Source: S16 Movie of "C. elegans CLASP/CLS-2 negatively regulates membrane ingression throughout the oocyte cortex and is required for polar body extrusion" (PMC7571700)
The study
The authors film live C. elegans oocytes during meiosis I, in controls and after loss of one of three proteins needed for normal spindle assembly (CLS-2, KLP-18 or MEI-1), to ask how the meiotic spindle relates to polar body extrusion.

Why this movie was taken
It is one of two example movies of klp-18(RNAi), where feeding RNAi depletes the kinesin-12 KLP-18, known from earlier work to be needed for a two-poled oocyte spindle. The oocyte is filmed ex utero (dissected out of the worm). NMY-2::GFP (green) reports non-muscle myosin II, a component of the contractile ring; mCherry::H2B (magenta) reports chromosomes. Spinning disk z-stacks (1 µm steps) were projected in 3D and rotated to look down on the region where a contractile ring would be. The panels are unlabelled: left appears to be the merge, right green alone. Stacks were taken every 10 s; 36 frames, so about 6 min if none were dropped. No clock or scale bar is visible.

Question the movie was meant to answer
How are non-muscle myosin and the chromosomes arranged during meiosis I in an oocyte depleted of KLP-18, and how does this change over time?

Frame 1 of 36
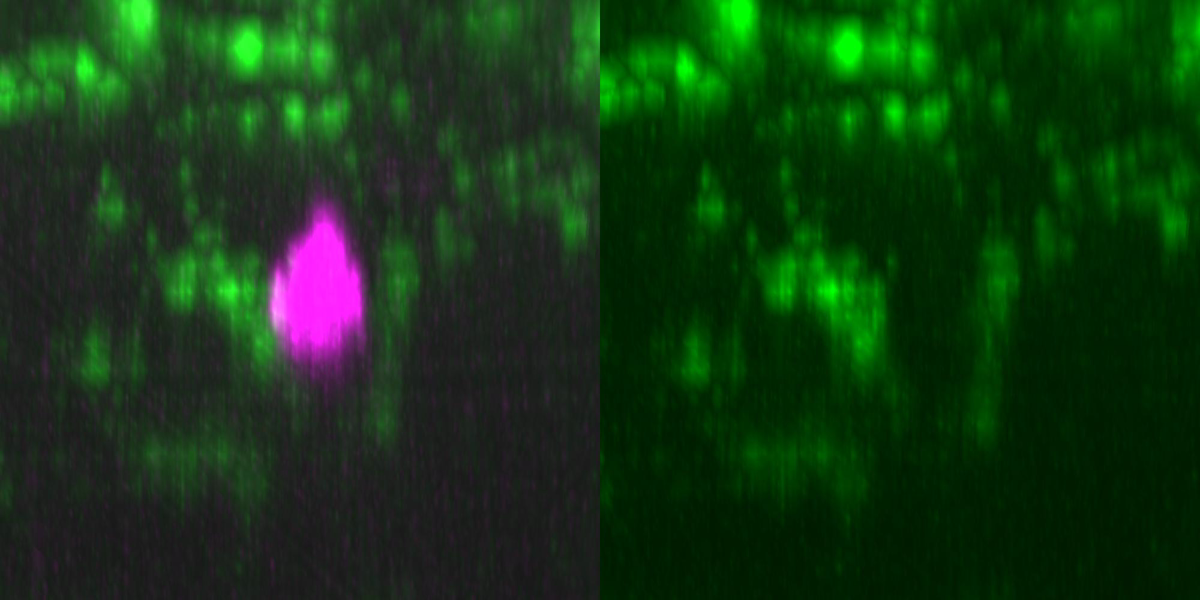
The C. elegans oocyte must discard half its homologous chromosomes into a tiny polar body. In normal meiosis I, a small spindle without centrosomes sits end-on against the cortex and anaphase pulls the homologs apart. RhoA signalling drives actomyosin contraction across the cortex, and a contractile ring forms around the outer spindle pole, then ingresses past one chromosome set and pinches it off. Kinesin-12 KLP-18 helps sort microtubules into two poles; earlier work shows that without it the spindle is monopolar (PMC8963883). The movie therefore asks whether myosin can still organise into a ring, and where that ring goes, when there is no bipolar spindle to guide it.

Here the chromosomes form one compact H2B mass. That fits a monopolar spindle but does not diagnose one, since control oocytes also hold a single mass before anaphase. Its tapered, upright shape may partly reflect stretching by the coarse z-sampling. NMY-2 is already gathered into cortical patches, so the cortex is probably contractile, around anaphase onset. A dense cluster abuts the chromosomes on one side and a fainter streak runs along the other, leaving a myosin-poor zone between them. This could be a ring starting to assemble or chance flanking patches; no continuous ring is visible yet.

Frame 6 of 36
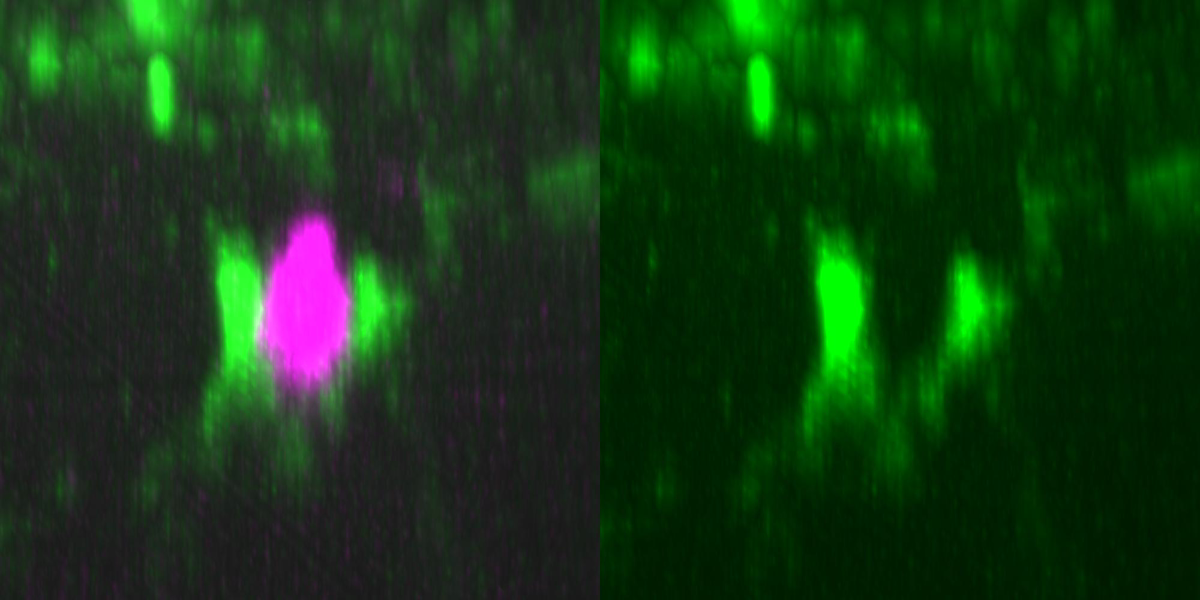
Over about 50 s the oocyte concentrates its myosin around the chromosomes, so a ring-like assembly now looks more likely than chance flanking patches. The loose NMY-2 cluster on one side condenses within the first 20 s into a dense band against the H2B mass. The opposite side lags, brightening mainly in the last 20 s. Fainter arms from both sides now converge beyond one end of the chromosomes, while the other end stays open, giving a U or V rather than a closed ring.

Many scattered patches nearby fade over the same period, so contractile flow probably sweeps myosin inward, with local RhoA-driven recruitment adding to it; these frames cannot separate the two. A bipolar spindle therefore seems unnecessary for this gathering. The myosin-poor gap narrows by roughly a fifth as the cluster condenses, then holds its width, so constriction is not sustained. The chromosomes remain a single mass, but it lengthens by nearly a fifth without widening, which could be early stretching or a slow turn of an elongated mass into view.

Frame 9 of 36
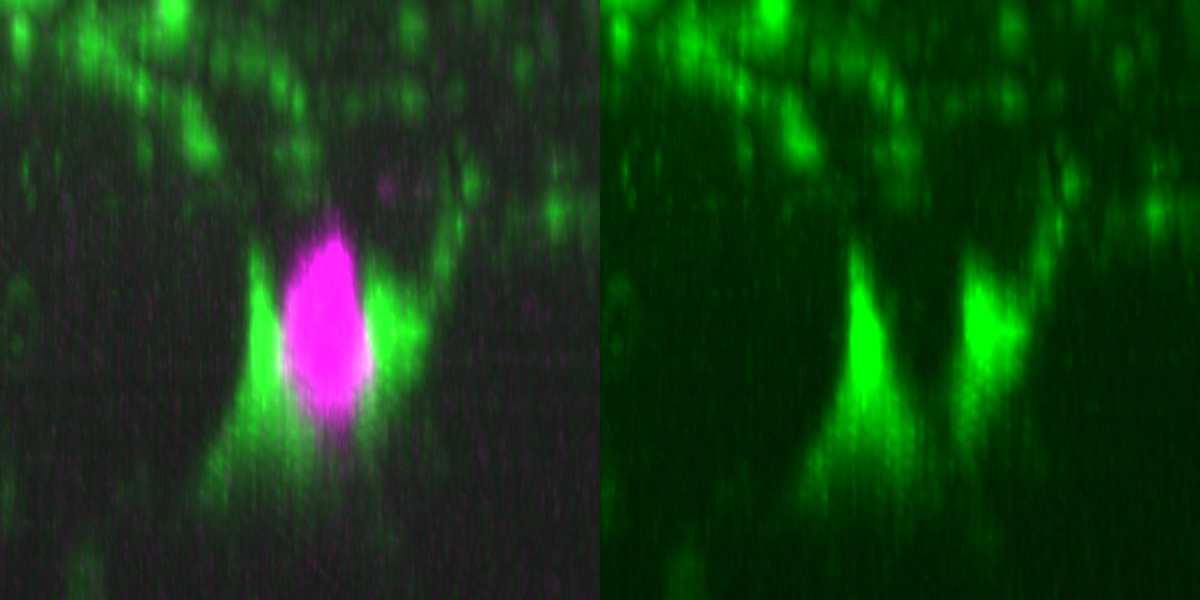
The oocyte keeps loading myosin around its chromosomes, and over these 30 s the lagging side catches up. Its NMY-2 cluster grows from a small patch into a broad wedge against the H2B mass, while a faint patch farther out becomes a slanting strand that reaches it. That strand is probably cortical actomyosin drawn taut or flowing in under tension. The opposite band tapers at one end and fans out at the other, more a redistribution than an obvious gain.

The two flanks are now better matched, but this is still not a ring. One end remains open, and beyond the other the arms approach without clearly joining, so the earlier U or V is at best incomplete. The gap between the flanks narrows only slightly, too little to call constriction. Chromosomes and flanking myosin shift together, which could mean they are mechanically coupled or simply that the whole oocyte drifts. The H2B mass remains single, with no sign of segregation.

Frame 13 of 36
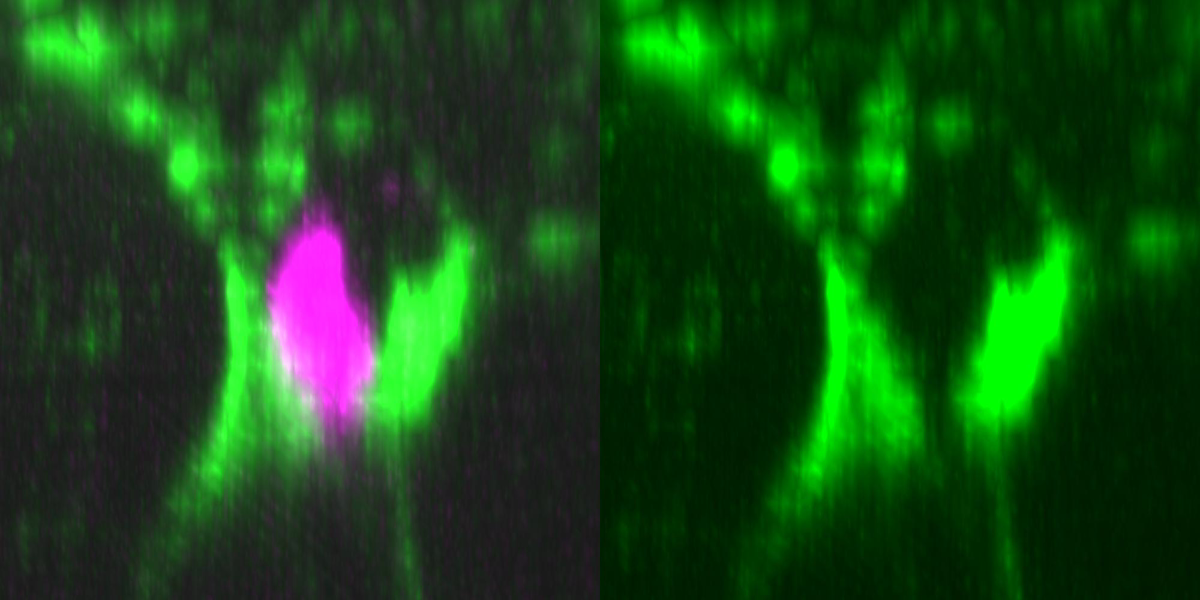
The oocyte is now linking its myosin patches into cables, but these are not closing around the chromosomes. Over 40 s the formerly lagging flank gains the most NMY-2. Its wedge becomes a dense block, and the slanting strand thickens, shortens and merges with it, supporting the idea that cortical actomyosin contracts or flows inward. A thin fibre also emerges from its far end.

The opposite band splays late in the interval into a bowed outer cable and a weaker inner arm along the H2B mass. The outer cable nearly joins a row of patches that has been brightening and aligning, with a second row converging on the same tip. Such long cables suggest tension spread across the cortex rather than confined to a ring.

The flanks move apart at one end of the chromosomes while staying close at the other, so the slight narrowing noted earlier has not become constriction. The H2B mass tilts and is now about half again as long as at the start, though barely wider. Uneven myosin pull, the monopolar spindle or anaphase-like stretching could draw it out; turning of the oocyte or the mass could instead bring its long axis into view. It stays single.

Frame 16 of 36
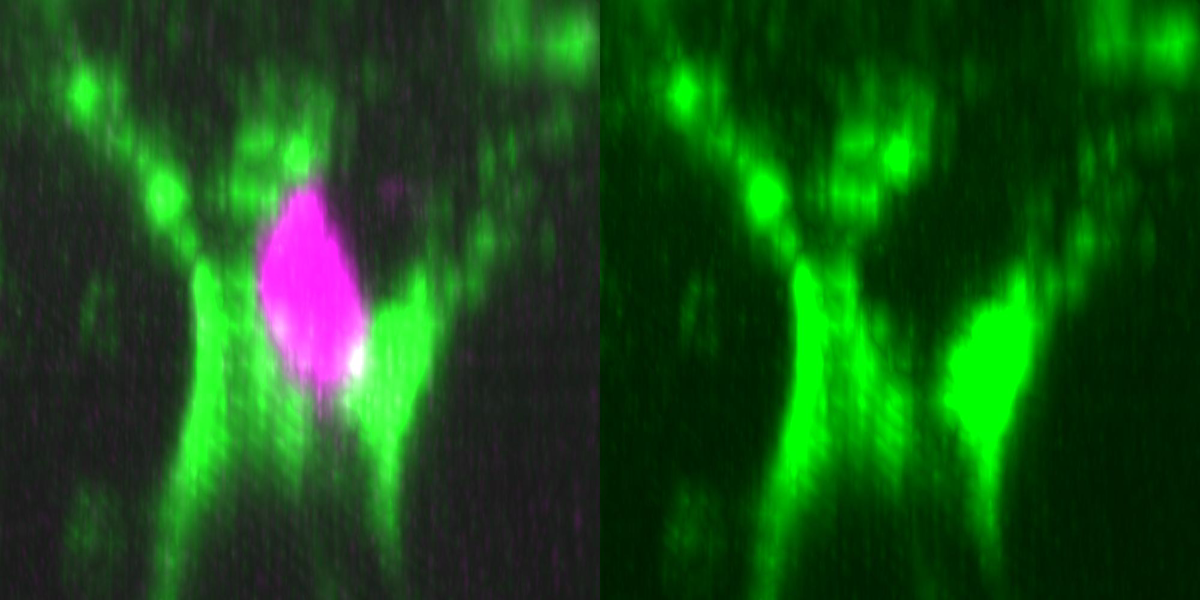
The oocyte is pulling its myosin into a more continuous network, but it is still not squeezing the chromosomes. On the formerly lagging flank, an outlying NMY-2 patch moves in toward the dense block, and by the end a beaded strand runs outward from the block's tip. This mirrors the patch row on the opposite side, and the patch's travel supports inward flow rather than recruitment alone. The block itself becomes more rounded, and its thin distal fibre thickens into a taper, probably as myosin redistributes along a cable under tension.

The H2B mass shifts toward the patches beyond its end, mainly in the first 20 s. The split flank at first travels partway with it, whereas the block slips the other way; in the last 10 s both flanks move back while the chromosomes hold still. This opposed motion weakens simple drift or rigid coupling as an explanation. Uneven cortical pull or monopolar-spindle movement could cause it. The mass remains single, and patches partly cap its leading end. The flanks stay close only at its trailing end and lie farther apart beside its middle as it slides out from between them: no closed ring or clear constriction.

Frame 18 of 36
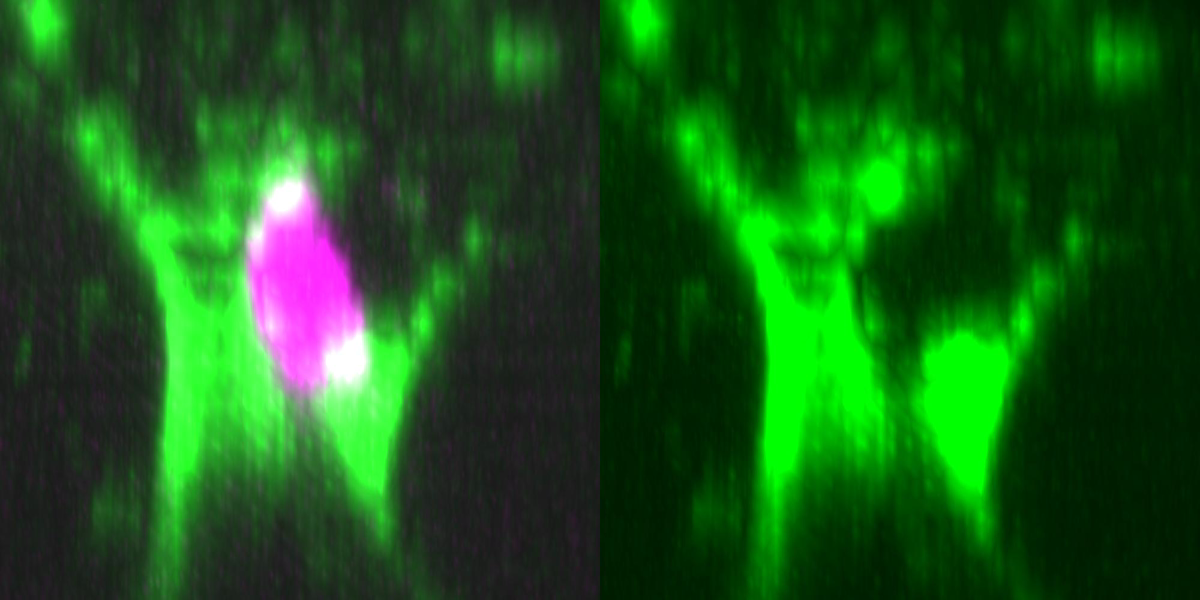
The oocyte is drawing its myosin in towards the chromosomes from several directions, and the partial ring extends further around them. In the split flank, NMY-2 fills the space between the outer cable and inner arm, mostly in the last 10 s, turning two strands into a broad sheet. Beads in the outlying row move towards this flank while another appears at the row's far end, as expected if contraction reels a cable in. The sheet's thickening probably combines this inflow with local recruitment.

The brightest patch beyond the chromosomes moves back onto their tip as a short crossbar links this cap to the cable. The chromosome tip barely moves, so myosin is now closing that distance. The rounded block opposite retreats from the cap, loses its upper tip and leaves that side open.

Together these form an uneven C, not a closed ring. The flanks approach only at the trailing end of the single H2B mass, where the gap shrinks by about a quarter; beside its middle the block's retreat leaves them farther apart. The mass's overlap with myosin may reflect projection through depth.

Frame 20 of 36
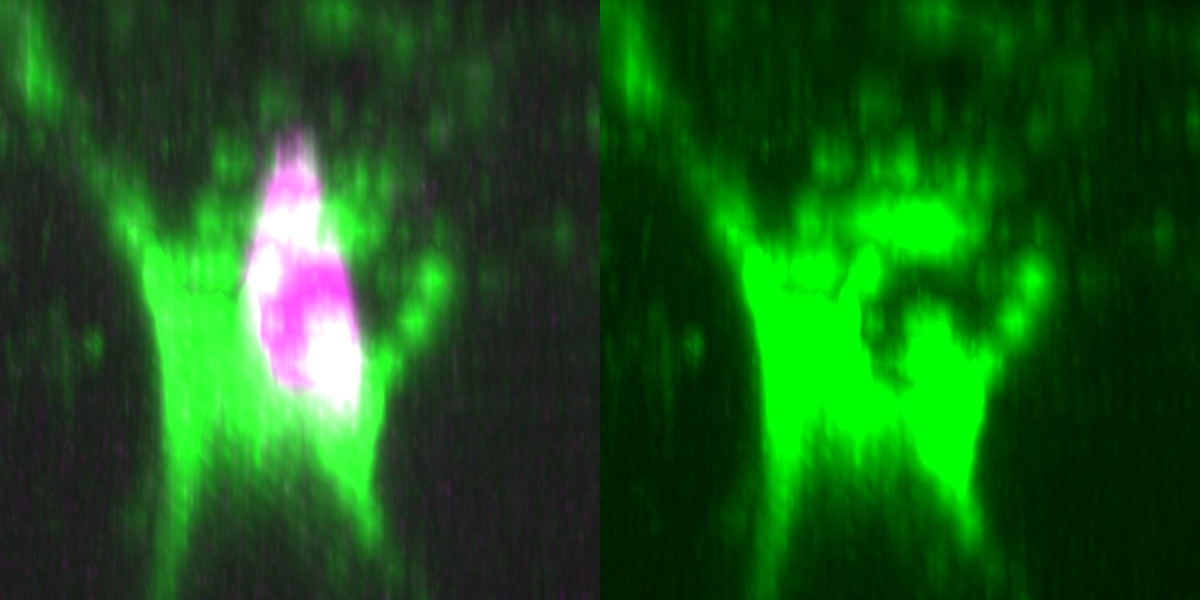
The oocyte is now closing myosin around part of its chromosomes, the first convincing sign of ring-like narrowing. NMY-2 fills the split flank into one continuous sheet. The opposite block moves inward and sends a lobe toward the cap, and the flanks join across the long-open end, mostly in the last 10 s. The beaded strand beside the block also draws in and shortens, supporting inward contraction, although strong NMY-2 brightening near saturation could exaggerate the joining.

The cap broadens into a bar reaching across toward the block. Together these enclose a small myosin-poor opening over the chromosomes, with a remaining gap between the bar and the block.

The H2B tip now extends well beyond the bar, which has moved back along the mass. Myosin therefore seems to be closing across the chromosomes rather than enclosing them all. The mass lengthens by nearly a fifth in 20 s, to about twice its starting length, without getting thinner. Simple squeezing is therefore a poor explanation; chromosomes may be spreading along the axis, as in anaphase-like stretching, or the mass may be tilting further into view. It has not visibly split into two sets.

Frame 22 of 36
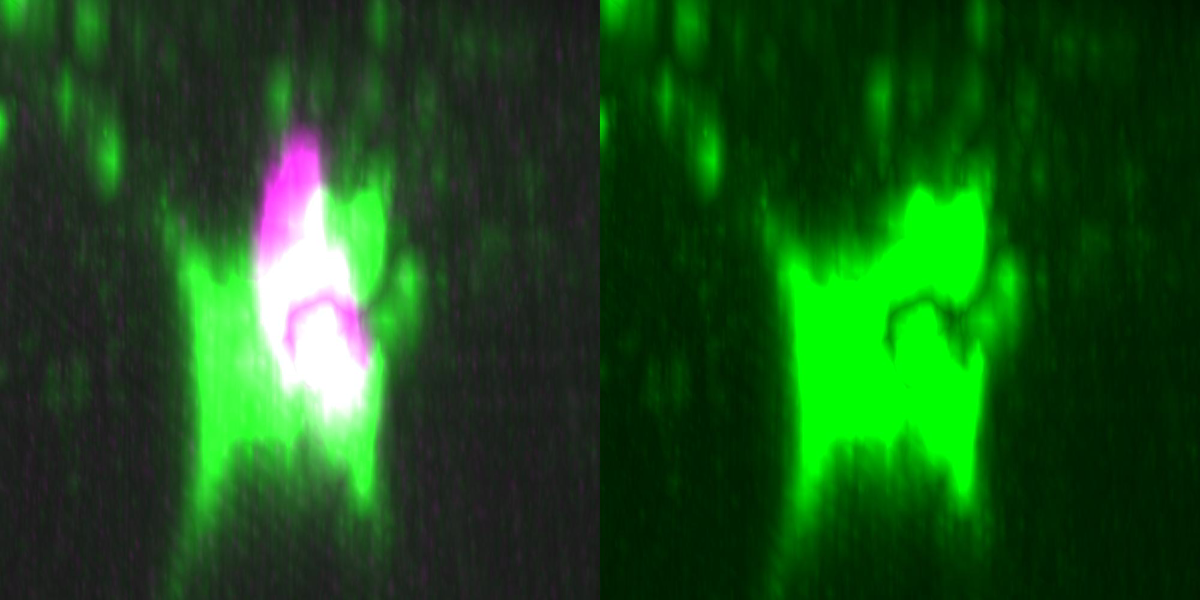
The oocyte is now constricting its myosin assembly over the chromosomes, strengthening the ring-like narrowing seen earlier. The cap first condenses from a bar into a compact block. In the last 10 s it fuses with the sheet, and the myosin-poor opening shrinks to a thin curved slit arching over the opposite block's lobe. The sheet's outer edge also moves inward, so the whole assembly becomes narrower. That argues for contraction as well as recruitment, although near-saturated NMY-2 could hide a wider opening.

The long cable feeding the sheet's corner fades and then loses its connection, leaving separate distal patches. It may have snapped, disassembled or been partly reeled in; losing that outward tether could help the sheet move inward. The beaded strand on the other side draws closer and shortens.

The H2B mass remains continuous, its tip projecting beyond the sheet with little myosin over it. It is only slightly longer than before, so its elongation has nearly levelled off at about twice the starting length. Myosin is therefore closing across a stretched-looking mass with no visible gap or cut, although this projection would hide a separation along the viewing axis.

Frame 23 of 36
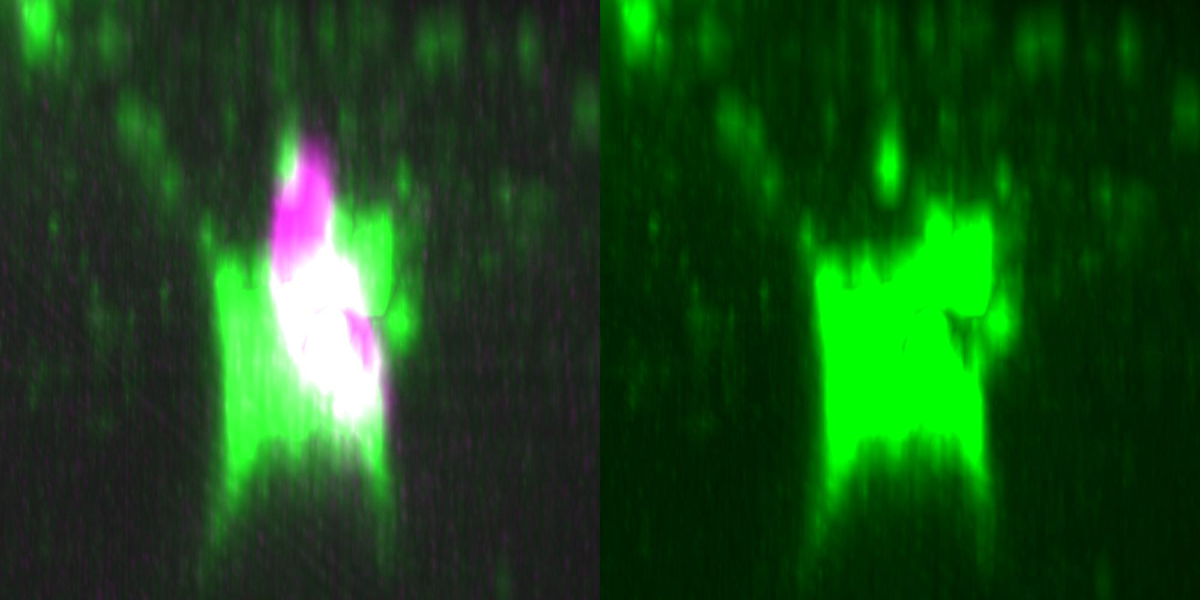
The oocyte has almost finished closing the myosin-poor opening over its chromosomes. Within 10 s, the curved slit above the opposite block's lobe fills with NMY-2, leaving faint traces and a small wedge on the side that closed last. The notch at the other end, where the flanks joined, also fills in. The sheet's outer edge moves inward again while the far side of the assembly stays nearly still, and the cap draws back toward the block. This one-sided narrowing fits contraction, with the sheet freer to move after losing its cable, but saturated NMY-2 could hide a residual lumen.

The surrounding cortex still feeds the assembly: the beaded strand condenses into one bright bead at the wedge's mouth, and an outlying patch brightens as it reaches the chromosome tip. The distal remnants of the lost cable dim, suggesting disassembly.

The H2B mass shifts slightly in the same direction as the sheet, perhaps pushed by it. It remains single, its tip still projecting, so closure has neither separated nor visibly cut the chromosomes.

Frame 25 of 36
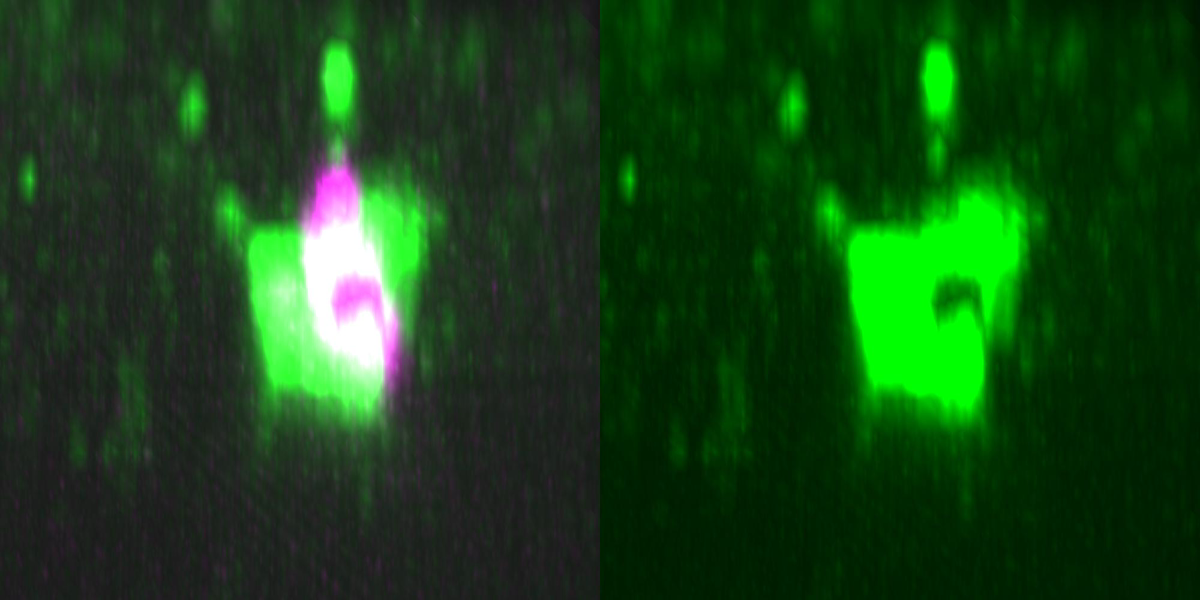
The oocyte has not sealed its myosin assembly: the thin slit over the chromosomes reopens as a hooked, myosin-poor gap, mostly in the last 10 s, so the earlier near-closure was overstated. Local NMY-2 loss, weakening tension or tilting of the assembly could each expose it.

Elsewhere the assembly keeps compacting. Its two trailing corners pull in and the end where the flanks joined narrows, consistent with contraction. The bead at the gap's mouth merges with the cap into an arm along the H2B mass, partly bordering the gap's outer side.

The surrounding cortex regroups too. Fragments of the lost cable sharpen into beads, one touching the sheet's corner, which weakens the case for simple disassembly. Another large patch brightens beyond the chromosome tip, in line with a smaller one at the tip.

Myosin and chromosomes shift together, so much of that motion is probably oocyte drift. The single H2B mass shortens by about a quarter, mostly in the last 10 s, and projects less beyond the sheet. Such a rapid reversal of its long stretch suggests the mass is turning toward the viewer, though recoil is possible; less projection therefore does not argue against expulsion.

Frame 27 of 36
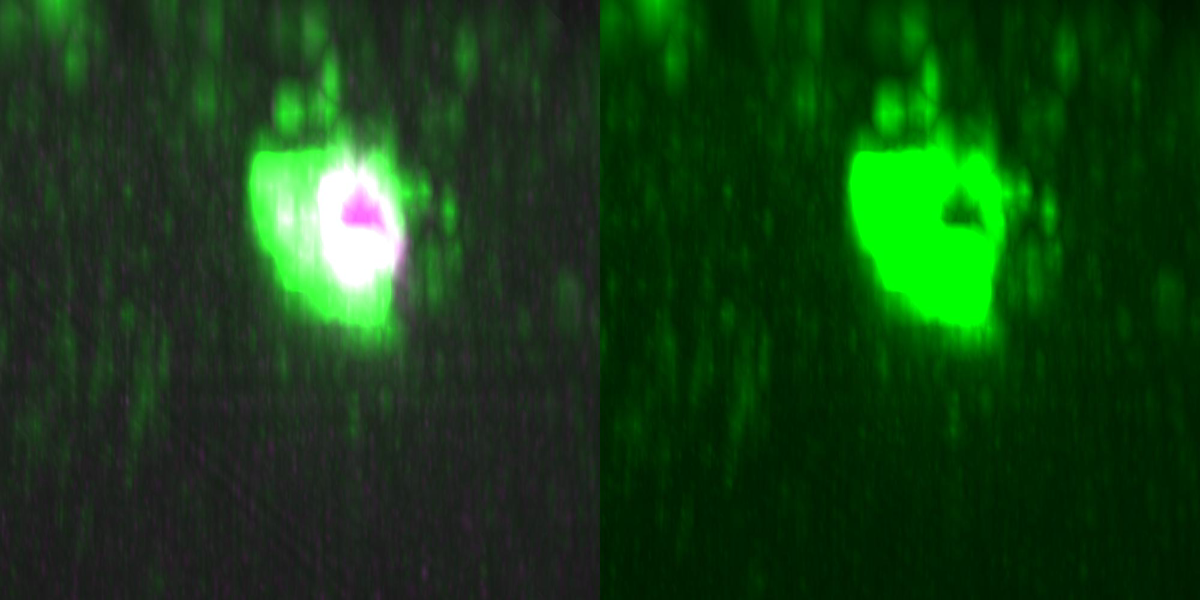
The oocyte now encloses the single H2B mass in a nearly complete myosin collar. In the first 10 s the hooked gap becomes a rounded opening, as NMY-2 in the side arm joins the sheet and the opposite block. The opening then turns triangular and slightly smaller, below a notch where the rim is thin. It stays open over H2B, which favours a real lumen that earlier saturation partly hid, though not a steadily closing one.

The H2B mass loses its projecting tip and becomes short and rounded, in step with the shrinking, tapering collar. Contraction may be compacting the chromosomes, or the mass may be turning end-on and passing through the opening in depth, so extrusion cannot be judged from this view. This revises the earlier idea that myosin was simply closing across them.

The bead at the sheet's corner merges into it, and the large distal patch dims as the collar approaches, so the cortical supply is probably being absorbed or dispersed. Some shared movement is still likely oocyte drift.

